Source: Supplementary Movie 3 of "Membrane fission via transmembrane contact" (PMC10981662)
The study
The authors make cell-free lipid membrane tubes with one bilayer or two nested bilayers, put them under mechanical or osmotic stress, and study how the membranes remodel, using fluorescence microscopy, cryo-electron microscopy and molecular theory.

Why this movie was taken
To watch in real time what tubes do under flow conditions that mimic the blotting step used just before freezing in the cryo-electron microscopy experiments. There are no cells or proteins. Buffer is infused into a microfluidic chamber (rate printed as 15 L/min, presumably 15 µL/min). The greyscale signal is the fluorescent lipid RhPE (rhodamine-labelled), so it shows membrane; in this system, fluorescence per unit tube length scales with tube radius and with the number of bilayers. Whether these particular tubes have one or two bilayers is not stated. Single panel, with a black strip at right carrying the scale bar (4 µm) and a clock, 0.0 to 27.0 s over 136 frames (about 0.2 s apart). A red arrow added by the authors marks one moment.

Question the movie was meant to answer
How do the brightness, shape and continuity of the membrane tubes behave over time under hydrodynamic flow?

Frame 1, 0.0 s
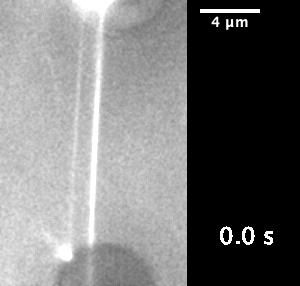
This is a protein-free system of lipid nanotubes: cylinders of fluid membrane strung between anchored lipid deposits. Two tubes, about 15 µm long, run from a saturated RhPE-rich mass, probably the lipid reservoir, toward a dark rounded object that is probably part of the support. The fainter tube meets a small bright lipid deposit at its edge, and the brighter one seems to continue dimly across it.

A tube's radius reflects a balance: lateral tension narrows it, while bending stiffness resists tighter curvature. Because lipids flow within the membrane, a tube connected to a reservoir can usually exchange lipid with it and adjust its radius. Infused buffer adds drag and stretching, as blotting would before freezing. The test is whether the tubes thin smoothly, remodel locally or break; in a double-bilayer tube, the inner and outer cylinders might also respond separately.

For now both tubes are continuous and nearly straight, so they are under tension and anchored, with no visible bulges or gaps. The much stronger RhPE signal of one tube means more membrane per unit length, through a larger radius, an extra bilayer or both. Brightness alone cannot separate these, and the radii are probably below optical resolution. One frame cannot show whether flow is already loading them.

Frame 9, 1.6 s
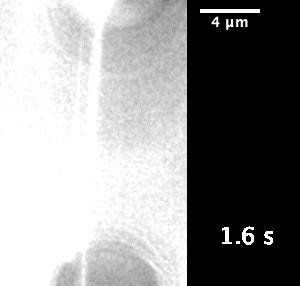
Flow is probably now loading the bright tube sideways, and the tube yields by swinging rather than breaking. Its lower end shifts about 0.5 µm toward the fainter tube, mostly within the first second, while its junction with the lipid reservoir and the deposit beside the support barely move. That makes stage drift unlikely. The segment crossing the support swings too, so the tube seems to be held farther along, not at the support's edge. It stays nearly straight, which suggests that tension still dominates over drag.

From about 0.8 s, a diffuse RhPE signal spreads in from the deposit side and by 1.6 s hides the lower parts of both tubes. This is probably out-of-focus lipid debris swept in by the buffer, since tube membrane could not fill so wide an area. The bright tube's apparent broadening therefore cannot be read as a larger radius. Where visible, both tubes remain continuous; the hidden stretches cannot be judged.

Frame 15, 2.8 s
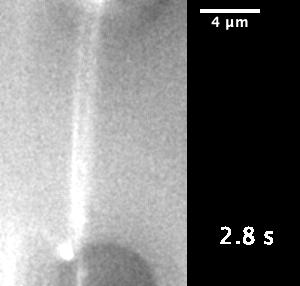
The cloud of RhPE signal thickens until it swamps the field at about 2.0–2.4 s, then clears abruptly, which supports lipid debris carried by the buffer rather than swelling tubes. Both tubes are continuous at 2.6 s, so neither broke permanently while hidden. A bright stretch lies on the bright tube where it crosses the support at 2.6 s, perhaps a packet of membrane entering.

The bright tube then changes within 0.2 s: its peak signal falls sharply, most strongly toward the reservoir, and it becomes broad and blurred as it shifts roughly 0.4 µm further toward its neighbour. The fainter tube and the deposit stay in place and fairly sharp, so a uniform loss of focus is unlikely. Summed across the smeared width, the signal from mid-length to the support is no lower than before the cloud, so there the tube is probably swinging sideways during the exposure rather than losing membrane; saturation at the start makes this comparison rough. Toward the reservoir the summed signal is about a quarter lower, which could mean local thinning or movement out of the focal plane. The bright reservoir area nearly vanishes too, so the reservoir may have moved or lost lipid. The bright tube still appears connected, though its faint upper stretch is hard to judge.

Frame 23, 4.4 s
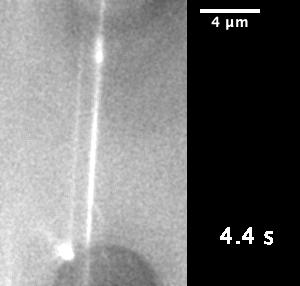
A compact bulge of membrane now runs along the bright tube without breaking it. At 3.0 s the signal thickens near the support. After another haze clears, a spindle roughly 1.5 µm long is distinct at 3.6 s and moves away from the support at a nearly steady 7 µm/s. Diffusion would spread the lipid out, so the bulge is probably driven by buffer drag, which also brought the debris in from that side, or by a tension difference along the tube. Its alignment with the tube favours a local swelling, but a vesicle sliding along the tube remains possible.

The tube also springs back about 0.8 µm from its neighbour and sharpens, supporting the idea that much of the previous dimming was displacement and blur. The fainter tube barely responds.

One correction: the bright mass taken for a reservoir is gone by 3.0 s, yet the bright tube continues past its site, so it was not that tube's end anchor.

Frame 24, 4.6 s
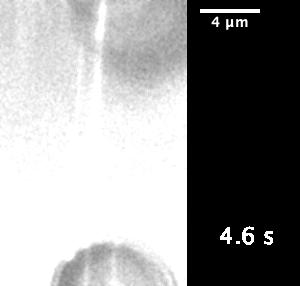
The bulge keeps travelling along the bright tube away from the support: its trailing end advances about 1.5 µm in 0.2 s, close to the earlier 7 µm/s. This steady pace fits continued driving by drag or a tension difference. The bulge now looks longer, reaching the edge of the view. The membrane could be spreading along the tube, but added background and saturation could produce the same appearance, so a change in shape is not established.

At the same time another RhPE cloud arrives from the support side, saturating the middle of both tubes and hiding the deposit. Such repeated, sudden clouds suggest that the buffer carries lipid in discrete clumps. The bright tube remains continuous behind the bulge until the haze covers it, and its segment over the support stays in place, so this cloud causes no obvious swing there. A second bright strand now crosses the support; it may be newly arrived lipid or a tube not resolved before. Continuity of the hidden stretches is unknown.

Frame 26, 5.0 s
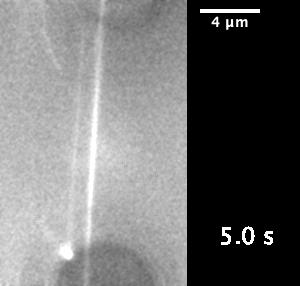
Both tubes have come through another lipid cloud intact. The RhPE haze saturates most of the field at 4.8 s and is largely gone 0.2 s later, the quick passage expected of a clump carried by buffer. The fainter tube still meets its deposit, and the bright tube is straight and crosses the support where it did before, so both remain tensioned and anchored.

The bulge is no longer in view. At about 7 µm/s it would just have left the field, although relaxation into the tube cannot be excluded because the haze hid its final stretch. The tube it travelled along shows no gap or visible constriction. Its RhPE signal is strongest mid-length and weaker toward both ends, either because membrane per unit length varies or because the ends lie out of focus.

The second strand over the support has gone, making passing lipid more likely than a stable tube. A faint, curved strand beside the fainter tube, with an apparently free end, may be a loose or partly out-of-focus tube.

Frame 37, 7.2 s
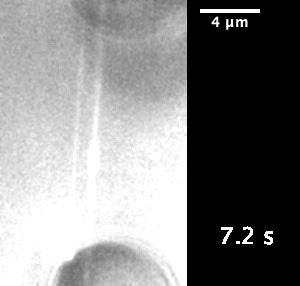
A second membrane bulge now travels the bright tube, in the same direction and at about the same pace as the first, so bulging is recurrent. It enters along the segment over the support by about 6.0 s, showing that this segment conducts membrane and that the bulge originates beyond the view. A distinct spindle advances at 6–7 µm/s through 6.8 s; at 7.2 s a thickening farther along probably marks it, although a new lipid cloud blurs its outline.

A loose RhPE clump passes the same way, at roughly 20 µm/s if it is the same clump at 6.4 and 6.8 s. The slower bulge would fit membrane dragged by flow but held back by its tube, whether a swelling or an attached vesicle.

The bright tube is also losing membrane per unit length. Between 5–6 s and 6.2–7 s its RhPE signal, summed across the tube's width, falls by about a fifth at mid-length and a quarter toward the far end. The tube does not broaden and its neighbour does not dim, so thinning explains the loss better than defocus or bleaching. Neither tube visibly breaks; the cloud hides their lower ends. The curved strand beside the fainter tube is gone by 5.4 s, favouring passing lipid over an anchored tube.

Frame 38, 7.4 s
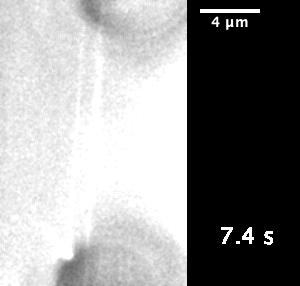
The flow sweeps another lipid cloud across both tubes without visibly breaking either. On the side beyond the bright tube, its RhPE front advances roughly 4 µm in 0.2 s, or about 20 µm/s. This is close to the speed estimated for the loose clump and supports lipid carried freely by the buffer. The cloud is already thinning next to the support, where the bright tube's lower end re-emerges, and the fainter tube's deposit is visible again. Neither tube swings noticeably, so tension and anchoring appear to survive this pulse.

The second bulge can no longer be followed. At 6–7 µm/s it should now lie in the saturated mid-length. The bright tube looks brighter and slightly broader nearer its far end, but a bulge reaching there would have had to speed up severalfold. Added haze is the likelier cause, although membrane pushed ahead of the bulge could contribute. The brightening is therefore not evidence that the tube has recovered from its possible thinning, and the saturated middle cannot be judged for continuity.

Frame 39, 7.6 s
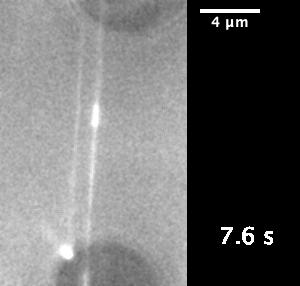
The second membrane bulge has survived the lipid cloud as a compact spindle, about 1.6 µm long, still on the bright tube. It lies beyond mid-length, roughly where 6–7 µm/s travel would put it, so it is probably the same bulge and has neither relaxed into the tube nor visibly spread. Keeping its length close to that of the first bulge suggests that it moves as a discrete packet, either a driven local swelling or an attached vesicle.

Both tubes remain straight and traceable now that the haze has cleared within 0.2 s, so this pulse broke neither. The far end of the bright tube is dim again, confirming that haze caused its earlier brightening. RhPE is stronger behind the bulge than ahead of it; the bulge might be leaving membrane behind, but the segment ahead also looks blurred, so defocus could explain the step. Over the support, a short bright stretch of this tube may be a third bulge entering, but its motion is not yet shown.

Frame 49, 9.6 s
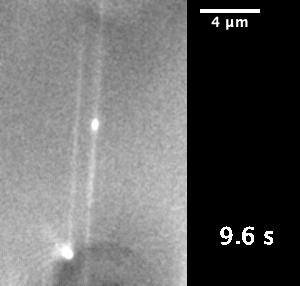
The bright tube carries two separate membrane packets in the same direction, and the later one slows as it travels. The second bulge keeps to about 7 µm/s until it leaves view around 8.6 s, still on the tube, so it did not relax there. The bright stretch over the support was indeed a third bulge: it emerges by 8.2 s at 5–6 µm/s, then falls to about 4 µm/s by 9.6 s. Local buffer drag or the tension difference has probably weakened, although a packet with more resistance to sliding is also possible.

As it slows, this bulge shrinks from a spindle to a compact spot about 0.8 µm long. That revises the earlier length reading: if exposure fills most of the 0.2 s interval, a packet moving at 7 µm/s smears over about 1.4 µm, so the spindle length was largely motion blur. The compact form suits either an attached vesicle or a small swelling.

Both tubes stay straight and continuous. The bright tube looks dimmer behind this bulge than behind the second, perhaps thinning, but defocus remains possible.

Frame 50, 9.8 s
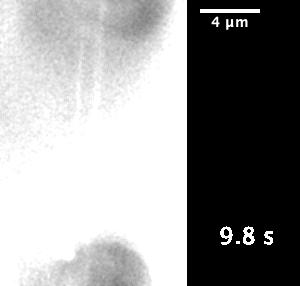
Buffer sweeps in one of the densest lipid clouds so far, and the parts of the tubes that stay visible barely react. RhPE saturates a broad band over mid-length within 0.2 s, too fast and too wide to come from the tubes' own membrane. Beyond the cloud, the far segments of both tubes keep their straight course and spacing, so neither has visibly gone slack or swung there. A rounded notch in the haze still marks the fainter tube's deposit, so that anchor has probably held. The support stays darker than the cloud around it, as expected if a solid object excludes lipid or blocks its light.

The third bulge is hidden. At about 4 µm/s it would lie just inside the saturated band. No spot has emerged ahead of it, so this pulse has probably not pushed the bulge beyond about 9 µm/s; whether it stopped, relaxed or detached is unknown. The hidden stretches cannot be judged for continuity, and the added haze leaves the possible thinning unresolved.

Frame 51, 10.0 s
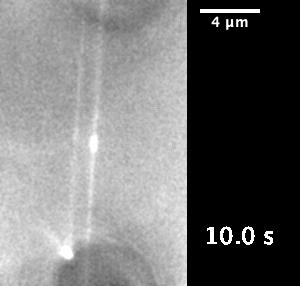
The third membrane bulge and both tubes survive this dense lipid cloud, which thins within 0.2 s to a diffuse RhPE background. The bulge is still on the bright tube near mid-length, so it neither detached nor relaxed while hidden. It has moved backward: it now lies about 1.3 µm nearer the support than at 9.6 s, so whatever pushed it along the tube reversed around the time the cloud passed. A swing in buffer flow that also brought the cloud is the likeliest cause, though a change in the tension difference along the tube is possible. The bulge looks longer, about 1.2 µm, as expected if motion smears it or the raised background saturates around it, without added membrane.

The bright tube is continuous through the bulge and straight, so it remains tensioned. Its RhPE peak is stronger behind the bulge than ahead, where the tube also looks blurred. Summed across the tube's width, however, the signal is about the same on the two sides, so the difference mainly reflects focus and the bulge marks no clear step in the amount of membrane.

The fainter tube still meets its deposit. The short strand on that deposit, visible from the start, shows clearly again, so the deposit seems to hold some lipid that trails from it.

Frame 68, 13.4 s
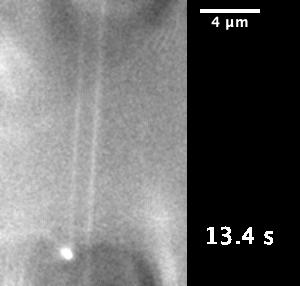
The third bulge finishes a backward excursion before it leaves, which suggests that the force driving it fluctuates. Between 10.0 and 10.4 s it slips about 1.5 µm more toward the support while the deposit stays put, making roughly 2.7 µm of retreat since 9.6 s. It then turns, climbs at about 7 µm/s and slows to 4–6 µm/s, leaving view after 12.2 s. Pulsating buffer drag explains this reversal more simply than a steady tension difference or a bulge that slides poorly. The bulge dims near 11.6 s but is bright again at 12.2 s, so that dip probably reflects defocus rather than lipid loss.

With the bulge gone, the bright tube's RhPE signal summed across its width is only about twice its neighbour's, compared with about four times at 5–6 s. The neighbour has not dimmed in parallel and the bright tube has not broadened at mid-length, so thinning is the best explanation, perhaps as membrane is carried away along the tube. A narrower radius or loss of a bilayer cannot be distinguished here.

Both tubes remain straight and continuous where visible. The deposit's side strand fades by 13.4 s, so that lipid was loosely held or has moved out of focus.

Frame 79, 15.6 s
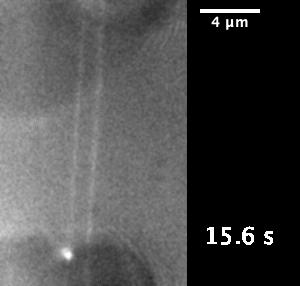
Both tubes sit through a quieter spell, straight and continuous with their spacing unchanged, and no new bulge is evident on either. Fewer dense lipid clouds arrive and the RhPE haze falls, so the supply of loose lipid from upstream is probably easing. Flow has not stopped, though: at 14.8 s a thin, wavy trace about 6 µm long appears beside the bright tube. A shorter trace at 15.0 s starts near its leading end, and both are gone by 15.2 s. Traces that join end to end are probably one small vesicle or lipid particle smeared by successive exposures, moving at about 30 µm/s, rather than a drifting tube fragment. It runs roughly parallel to the tubes at first, which suggests that flow here runs mostly along their length and loads them little sideways.

The bright tube keeps thinning slowly. Its summed RhPE signal is now less than twice its neighbour's at mid-length and only about 1.3 times near the support, without clear broadening. The neighbour stays as bright as before, so neither bleaching nor a general focus change accounts for the loss.

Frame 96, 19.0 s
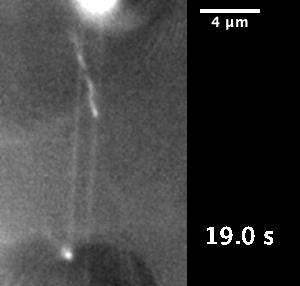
Both tubes keep their course and spacing while faster lipid traffic resumes around them. A saturated RhPE mass appears at their far end between 16.8 and 17.0 s and stays, unlike the clumps that pass within a frame or two, so it has probably lodged there or moved back into view. It occupies much the same place as the mass lost by 3.0 s, but the bright tube does not lastingly brighten, so no lipid transfer is evident.

At 17.8 s a diffuse streak over 10 µm long sweeps across both tubes, and at 18.0 s a short bright strand lies along the once-bright tube near the support. A bulge moving at 7 µm/s should still be in view at 18.2 and 18.4 s, yet none is, so passing lipid is likelier. At 18.8 s another streak lies along that tube, and the kinked strand at 19.0 s, about 5.6 µm long, starts where it ended and slants across to the fainter tube. These are probably successive exposures of one particle moving at 25–30 µm/s, rather than a loose tube fragment. Its changing course shows flow turning oblique beyond mid-length. Both original tubes survive the crossing.

The once-bright tube now carries about the same summed RhPE signal as its neighbour, 1.1 to 1.3 times by 17.6–18.6 s. It is somewhat blurrier, but blur spreads signal rather than removing it, so thinning toward its neighbour's size is likely if both have the same number of bilayers.

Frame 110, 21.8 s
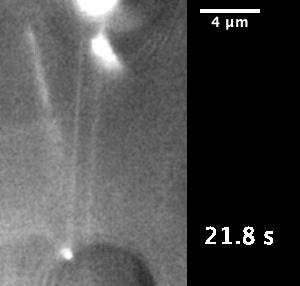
Loose lipid keeps streaming past the tubes, and one clump slows or changes depth as it closes on the far end of the once-bright tube. It can be followed through three exposures: it enters past the support at 21.4 s, makes a diffuse streak about 7 µm long at 21.6 s, and at 21.8 s is a saturated mass about 3 µm long over that tube, starting where the last streak ended. The shortening implies a fall from about 35 µm/s to roughly half of that or less, unless its leading part is lost in the glare of the lodged mass. It also sharpens, so it has changed depth. A thin bridge toward the lodged mass could be brightened tube, snagged lipid or glare; one frame cannot show attachment.

The streaks at 20.0, 21.4 and 21.8 s slant obliquely to the tubes, much like the strand at 19.0 s, so the flow is more oblique than suggested at 15.6 s. Neither tube swings noticeably, so tension still resists this sideways drag.

Between passing clumps, the two tubes now carry nearly equal summed RhPE signal. The once-bright tube looks fainter in places mainly because it is more blurred, but its loss of membrane per unit length has persisted. No break is evident, but the clump hides part of it.

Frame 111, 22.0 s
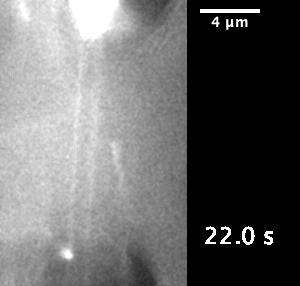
The lipid clump that slowed over the far end of the once-bright tube leaves that spot within 0.2 s, so it was at most briefly held there, and the tube outlasts the contact. The uncovered stretch is faint and broad but traceable, with no gap or visible bulge.

Meanwhile the lodged RhPE mass extends about 1.5 µm toward the support. The clump may have slid into it, continuing up the oblique line of the earlier streaks at roughly 10 µm/s. A fresh clump overlapping the mass, or movement of the mass itself, could look the same, and no membrane fusion is shown.

A new RhPE haze, thickest beside the fainter tube, and a short slanted streak beyond the other tube show that flow still carries loose lipid. Neither tube swings and the deposit stays put, so anchoring and tension appear to hold. The haze lowers contrast, so the once-bright tube's faintness here adds little to the case for thinning.

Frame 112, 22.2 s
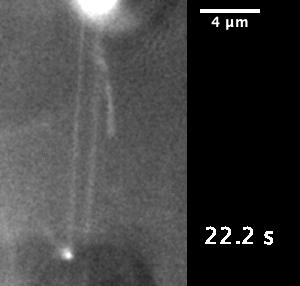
A loose lipid particle probably sweeps past the once-bright tube and curves in toward it near the lodged mass. A bent RhPE strand about 7 µm long now lies beside that tube, its near end almost exactly where the short streak ended at 22.0 s. The two streaks are best read as consecutive exposures of one particle carried away from the support at about 35 µm/s, although a loose tube branching off near the mass remains possible. The bend suggests that local flow turns there, perhaps around the mass.

The mass itself loses the 1.5 µm extension seen at 22.0 s, so that was more likely a passing clump, or a brief shift of the mass, than lasting addition of lipid.

With the haze gone, both tubes keep their course and the deposit holds. The once-bright tube roughly matches its neighbour nearer the support, but fades beneath the strand, where continuity is uncertain; thinning or defocus could explain this.

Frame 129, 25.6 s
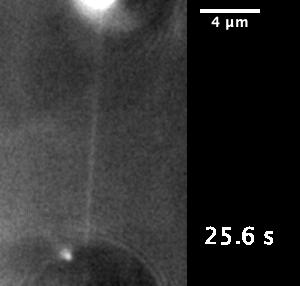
The originally fainter tube fails abruptly while its neighbour survives. It is still straight, continuous and joined to its deposit at 24.8 s, with no progressive dimming, bulge or gap, but by 25.0 s its whole visible length is gone, and it stays gone at 25.6 s. The authors' arrow marks this tube from 23.2 to 25.0 s. Scission under flow is the likely event: once cut, a tensed tube can retract into its attachments within a fraction of a second, although detachment would look the same. In related single-bilayer tubes frozen under hydrodynamic flow, extreme local constriction and collapse to a thread-like intermediate precede rupture and retraction (PMC11617631); nothing that small could be resolved here. The deposit stays without clearly brightening, so the membrane's destination is unknown. Defocus is less likely because the other tube is sharp. Fusion with that tube is also unlikely, since the survivor's summed RhPE signal does not rise.

A wavy strand about 11 µm long lies 4 µm beyond the survivor at 25.0 s, but a similar strand follows nearly the same course at 24.6 s while both tubes are intact. It is therefore probably passing or snagged lipid, not the released tube.

The once-bright tube is now sharper at mid-length, but its summed signal is unchanged, so focus affected its look more than its measured amount of membrane. Before the failure the two tubes carried nearly equal signal, so the tube that failed was not clearly the thinner one.

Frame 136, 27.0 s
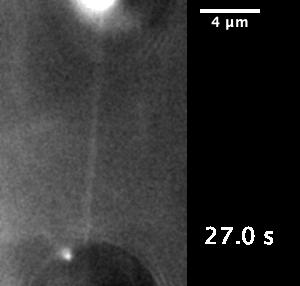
The surviving tube keeps its tension and anchorage to the end of the movie, while the failed tube does not re-form. The failed tube's path stays empty and its deposit stays put without clearly brightening, confirming lasting loss rather than brief defocus.

Flow still tests the survivor. At 25.8 s a compact RhPE particle with a curved tail reaches its lower end, and at 26.0 s a diffuse clump about 4 µm long covers that stretch. By 26.4 s the tube is traceable there again, without a gap, bulge or lasting swing, so both were probably passing lipid. Slanted strands appear beside it at 25.8, 26.4 and 26.6 s, each in a different place, so they too are probably particles smeared by their motion.

The survivor's summed RhPE signal is about the same as just before its neighbour failed, so it neither gained the lost membrane nor thinned measurably further. Its absolute radius and bilayer number remain unknown. Under similar flow, then, one tube carried moving bulges, thinned strongly and endured, while the other was already dim, changed little and failed abruptly; a difference in anchoring, a local defect or chance might explain which one broke.

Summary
Lipid nanotubes are fluid membrane cylinders whose radius balances tension against bending stiffness. Here two anchored tubes of very different RhPE signal met flowing buffer carrying loose lipid. From 0.8 s, lipid clouds repeatedly hid and uncovered them, as at 9.8 s. The brighter tube swung sideways by about 2.8 s, then sprang back straight. Three membrane packets travelled along it away from the support (3.0–4.6, 5.8–8.6 and 7.6–12.2 s), mostly at 4–7 µm/s, probably pushed by drag. The third went backward about 2.7 µm between 9.6 and 10.4 s before advancing again, suggesting that the drive fluctuated. Meanwhile this tube thinned: its RhPE signal summed across its width fell at least fivefold, from more than four times its neighbour's to about twice at 13 s and nearly equal by about 18–19 s. The neighbour stayed steady from about 3 s onward. The originally fainter tube was continuous at 24.8 s, vanished by 25.0 s and did not return. The other survived, faint, to 27.0 s.

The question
The movie answers this well for relative change. Continuity is clearest: both tubes persist through nearly 25 s of flow, then one is lost within 0.2 s (24.8 versus 25.0 s) and stays absent at 27.0 s. The authors call this scission, which fits, although detachment would look the same. Shape is fairly clear: the tubes stay nearly straight apart from the early swing, and the brighter tube carries moving packets (3.6, 7.6, 9.6 s). Brightness falls progressively in that tube, fastest at about 3–8 s, then levels off by about 19 s. The tube does not broaden to match, so defocus explains little, and the steady neighbour argues against bleaching. Losing one of two nested bilayers of similar radius would remove only about half the signal, so the radius itself must probably have fallen. Early saturation and the lack of calibration prevent conversion to absolute radius, and no stepwise bilayer loss is resolved.

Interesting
First, packets travel along only one tube and can reverse, with the reversal coinciding with a dense lipid cloud. They could be drag-driven swellings or attached vesicles, either of which would redistribute membrane. Movement is certain, identity is not. Faster imaging with tracer beads would test drag, and photobleaching a packet would show whether it exchanges lipid with the tube.

Second, the tube that thinned did so until its signal matched its steady neighbour's, and then the neighbour failed. One reading is that flow-raised tension drew both toward a similar narrow radius, where either could rupture; equal signal means equal radius only if bilayer number is the same. The failing tube showed no visible constriction first, whereas in the same study's osmotic-stress movie a dim local constriction lasts about 3 s before the tube disappears between two frames. Confidence is low with two tubes. Many tubes of calibrated radius and bilayer number, pulled between force-measuring anchors, would test it.

Third, the saturated lipid mass at the far end disappears by 3.0 s and a similar one occupies that place from about 17.0 s, without lastingly brightening the tube. It may be a mobile deposit poorly connected to the tube, or a focus effect. Confidence is low. Volumetric imaging, plus bleaching the tube near the mass, would show whether lipid passes between them.

